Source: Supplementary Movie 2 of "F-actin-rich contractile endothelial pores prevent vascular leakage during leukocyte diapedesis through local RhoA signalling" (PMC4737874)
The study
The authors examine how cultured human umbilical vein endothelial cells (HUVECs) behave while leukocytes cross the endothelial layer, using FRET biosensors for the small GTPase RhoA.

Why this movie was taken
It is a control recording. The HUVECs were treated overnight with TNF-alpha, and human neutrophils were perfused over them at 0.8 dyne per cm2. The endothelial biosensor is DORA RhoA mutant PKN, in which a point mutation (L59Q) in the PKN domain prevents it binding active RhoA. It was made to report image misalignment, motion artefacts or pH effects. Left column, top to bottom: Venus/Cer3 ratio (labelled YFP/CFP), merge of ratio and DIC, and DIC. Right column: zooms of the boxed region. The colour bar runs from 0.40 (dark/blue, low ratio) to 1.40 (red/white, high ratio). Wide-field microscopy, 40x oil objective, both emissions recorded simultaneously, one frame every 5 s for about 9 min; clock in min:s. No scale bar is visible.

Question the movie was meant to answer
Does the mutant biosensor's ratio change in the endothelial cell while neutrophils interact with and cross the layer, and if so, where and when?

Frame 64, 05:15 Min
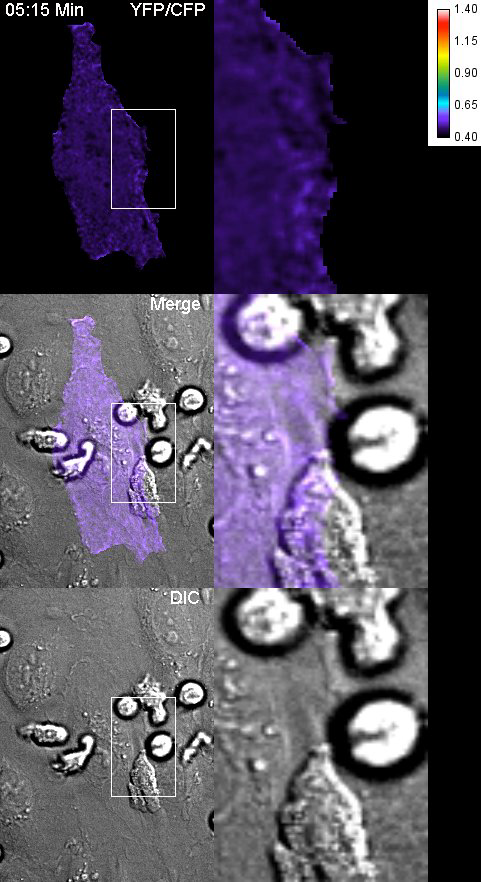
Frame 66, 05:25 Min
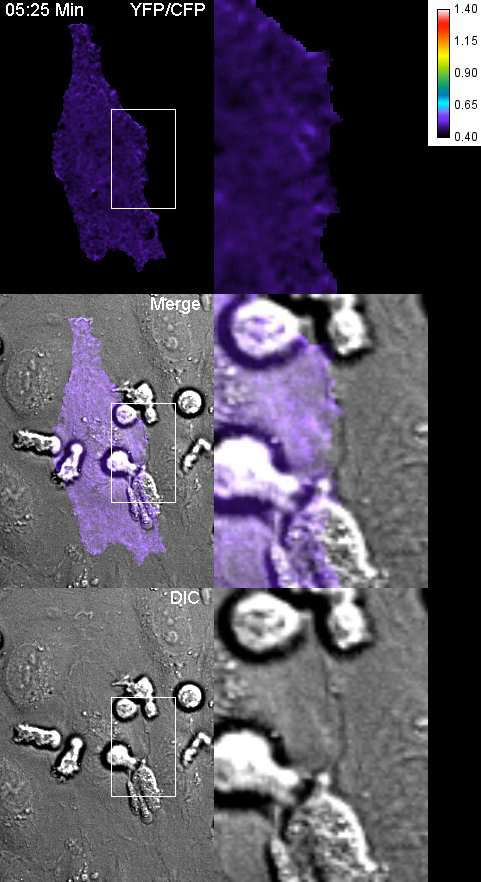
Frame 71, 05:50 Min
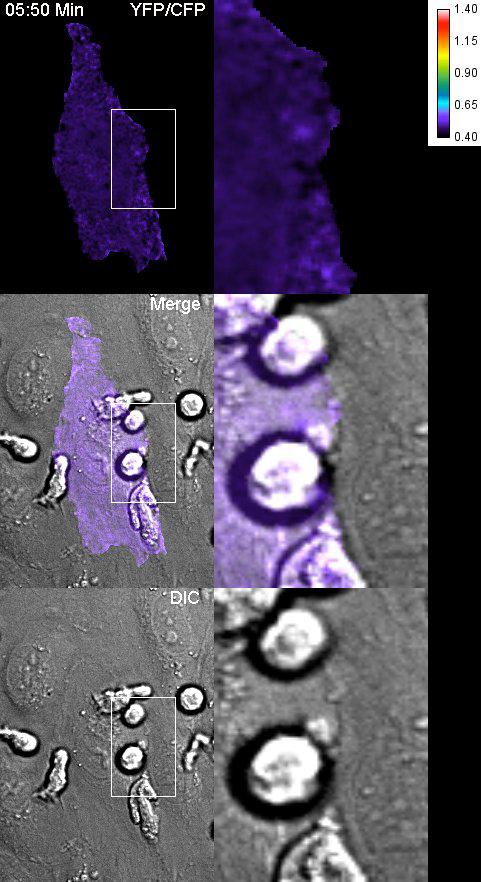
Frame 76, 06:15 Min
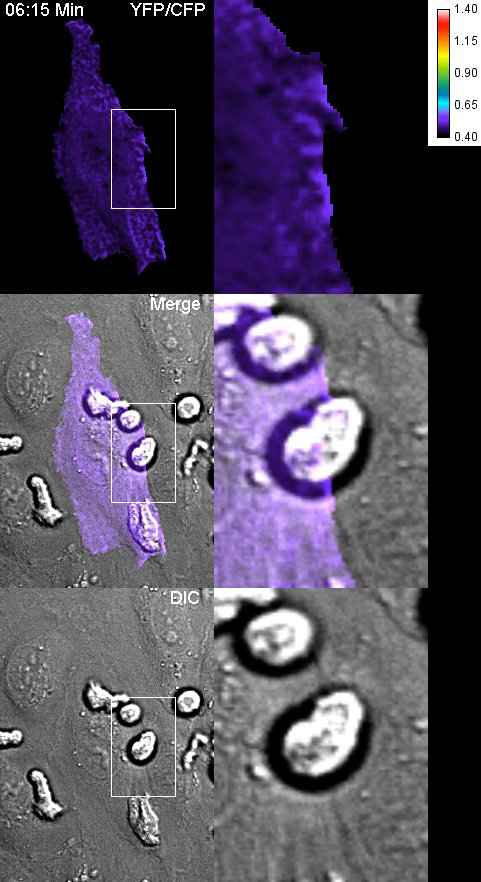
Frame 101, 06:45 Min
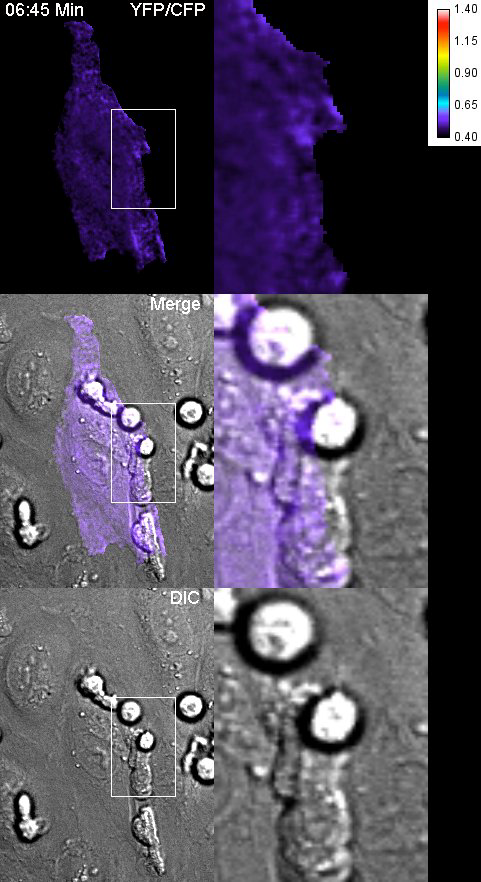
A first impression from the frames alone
The second crosser was first anchored at the tail of the first crosser. Seen: at 05:15 a round neutrophil reaches the HUVEC margin behind the first crossed cell. At 05:20-05:25 its body lies over the HUVEC, but a taper still ends at the small bright tail tip of the crossed cell. It then draws back toward that anchor, puts out a new process at 05:50-05:55, and from 06:30 probably crosses near the same place, taking the same route down the margin. Inference: repeat crossing may depend on a follower held by the leader's uropod, or by membrane it left behind, as well as on a permissive endothelial junction. Site reuse is known from other work, but a direct leader-tail tether would be a different mechanism. One case only; the taper may instead be anchored to the HUVEC junction at the same point.

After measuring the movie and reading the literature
Second neutrophil briefly caught beside the first's tail
In one event, a white blood cell rolling along a vessel-lining layer stopped for about half a minute beside the tail of one that had just crossed, then reached away from it and crossed where the first had gone in, so the tail contact did not mark the crossing point.

Two limits come first. What the taper was attached to cannot be tested: wide-field DIC gives no height, neutrophil membranes are unlabelled, and a dark halo hides any strand. Nor did I count all arrests with and without a leader. This is one event.

The sequence the first reader described is there. A neutrophil released from the cluster at the right rolls leftward with the flow and, between frames 64 and 65, stops just past the tail of one that has already crossed. Its body is drawn into a taper aimed at the leader's knob-shaped tail tip. Over the next 25 s it rounds up and draws back, from 8.6 to 6.7 um from that tip. It then sends out a new process, moves to the margin and appears under the HUVEC at 06:30.

The firmest finding is the shared crossing site: in the one pair available, the apical remnants of the two crossers lie about 1.1 um apart, and both run down the same margin. Site reuse is known: in the nearest paper I opened, once one neutrophil used a junctional protrusion, others followed the path and used the same exit site (PMC8437435).

The proposed cause does less well. The tail tip is 5 um from that site when the follower is caught and 15 um away by frame 74. The follower moves with the tip for three intervals, which favours a real attachment, but then goes the opposite way while the tip continues at about 13.6 um per minute. Its new process points away from the leader, and the cells are apart about 30 s before emergence. Contact did not predict crossing: of three apical cells with an end on a crosser, one crossed and two moved off without visible crossing. Those three contacts might also mean that crossers catch cells, which I could not test.

Nor is the taper specific: at least three were seen with no leader there, and the HUVEC margin lies within about 1.5 um of the tail. The two other movies opened offer no comparable pair.

The paper prints this second crossing at 06:40 only as a control, with a flow arrow opposite to the movement in the movie.

I favour ordinary capture near a junction, then reuse of a permissive site. A brief tether that aids arrest remains possible; a tether that anchors the crossing is not supported.

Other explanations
1. Real but brief tether to the leader's tail tip, helping arrest and not crossing (about 20%). For: taper geometry, initial co-movement. Against: continuity unresolved; no visible sideways pull on the tip when the follower is caught (x 323.8 to 325.8, frames 64-65). Needs membrane labels: not run.

2. Leader-tail tether that causes the repeat crossing, the first reader's idea (about 5%). For: sequence and shared site. Against: separated about 30 s before emergence, process directed away, tip about 15 um from the site by frame 74; 2 of 3 contacts not followed by visible crossing. Needs a comparison of crossers with and without leader contact: not available.

3. Membrane or signal left at the leader's entry site, or a bump raised by the crossed cell (about 5%; overlaps with the main explanation). For: the shared site, within about 1.1 um. Against: no convincing debris seen there between crossings; tapers also form where no crossed cell is seen. Not testable here.

4. Artefact of drift, splice or wrong cell identity (under 2%). Drift 0.5 px or less, no freeze in frames 63-79. The follower's identity across frames 64-65 rests on one 5 s jump, consistent with other leftward jumps.

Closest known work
Nearest, PMC8437435 (opened at passages; eLife 2021): once a neutrophil used a junctional membrane protrusion to cross, others followed this path and used the same exit site. Same: site and route reuse. Differs: endothelial protrusions, no leader-tail contact.

PMC10407253 (opened at passages; iScience 2023): primary adhered neutrophils promote secondary transmigration through endothelial filopodia; its introduction says neutrophils can bind adherent neutrophils via L-selectin. Same: first cells help later ones, and cell-cell binding is known. Differs: binding to adherent cells, not to the tail of a crossed cell.

PMC10431918 (opened at passages; eLife 2023): the uropod of extravasating neutrophils stays trapped at the vessel wall; CD31 signalling promotes detachment. Differs: the passages read mention no follower.

PMC8230032 (abstract only): neutrophil tethers about 20 um long under flow. PMC6456621 (abstract only): extravasation hotspots in vivo.

Left as possibly new: only the near-contact between a rolling neutrophil and a crossed cell's tail tip, seen once and not shown to be a bond.

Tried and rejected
Bridge test by line profile: dominated by the DIC halo, so it neither proves nor excludes a strand. Flow from the printed arrow: rejected, contradicts cell jumps. Automatic jump matching also gave rightward pairings; treated as chance pairs of unrelated cells, not individually checked. Movie 6 beaded string as a second leader-follower tether: rejected, beads stay as the crossed cell leaves and small dots were nearby before. Tail knob as the follower's residue: rejected, present at frames 62-64 before contact and kept by the leader afterwards; Movie 1's crosser has a similar knob without a follower. FRET margin as a pore marker: it bulges and shifts as the tail passes but shows no opening. First script failed on an import.

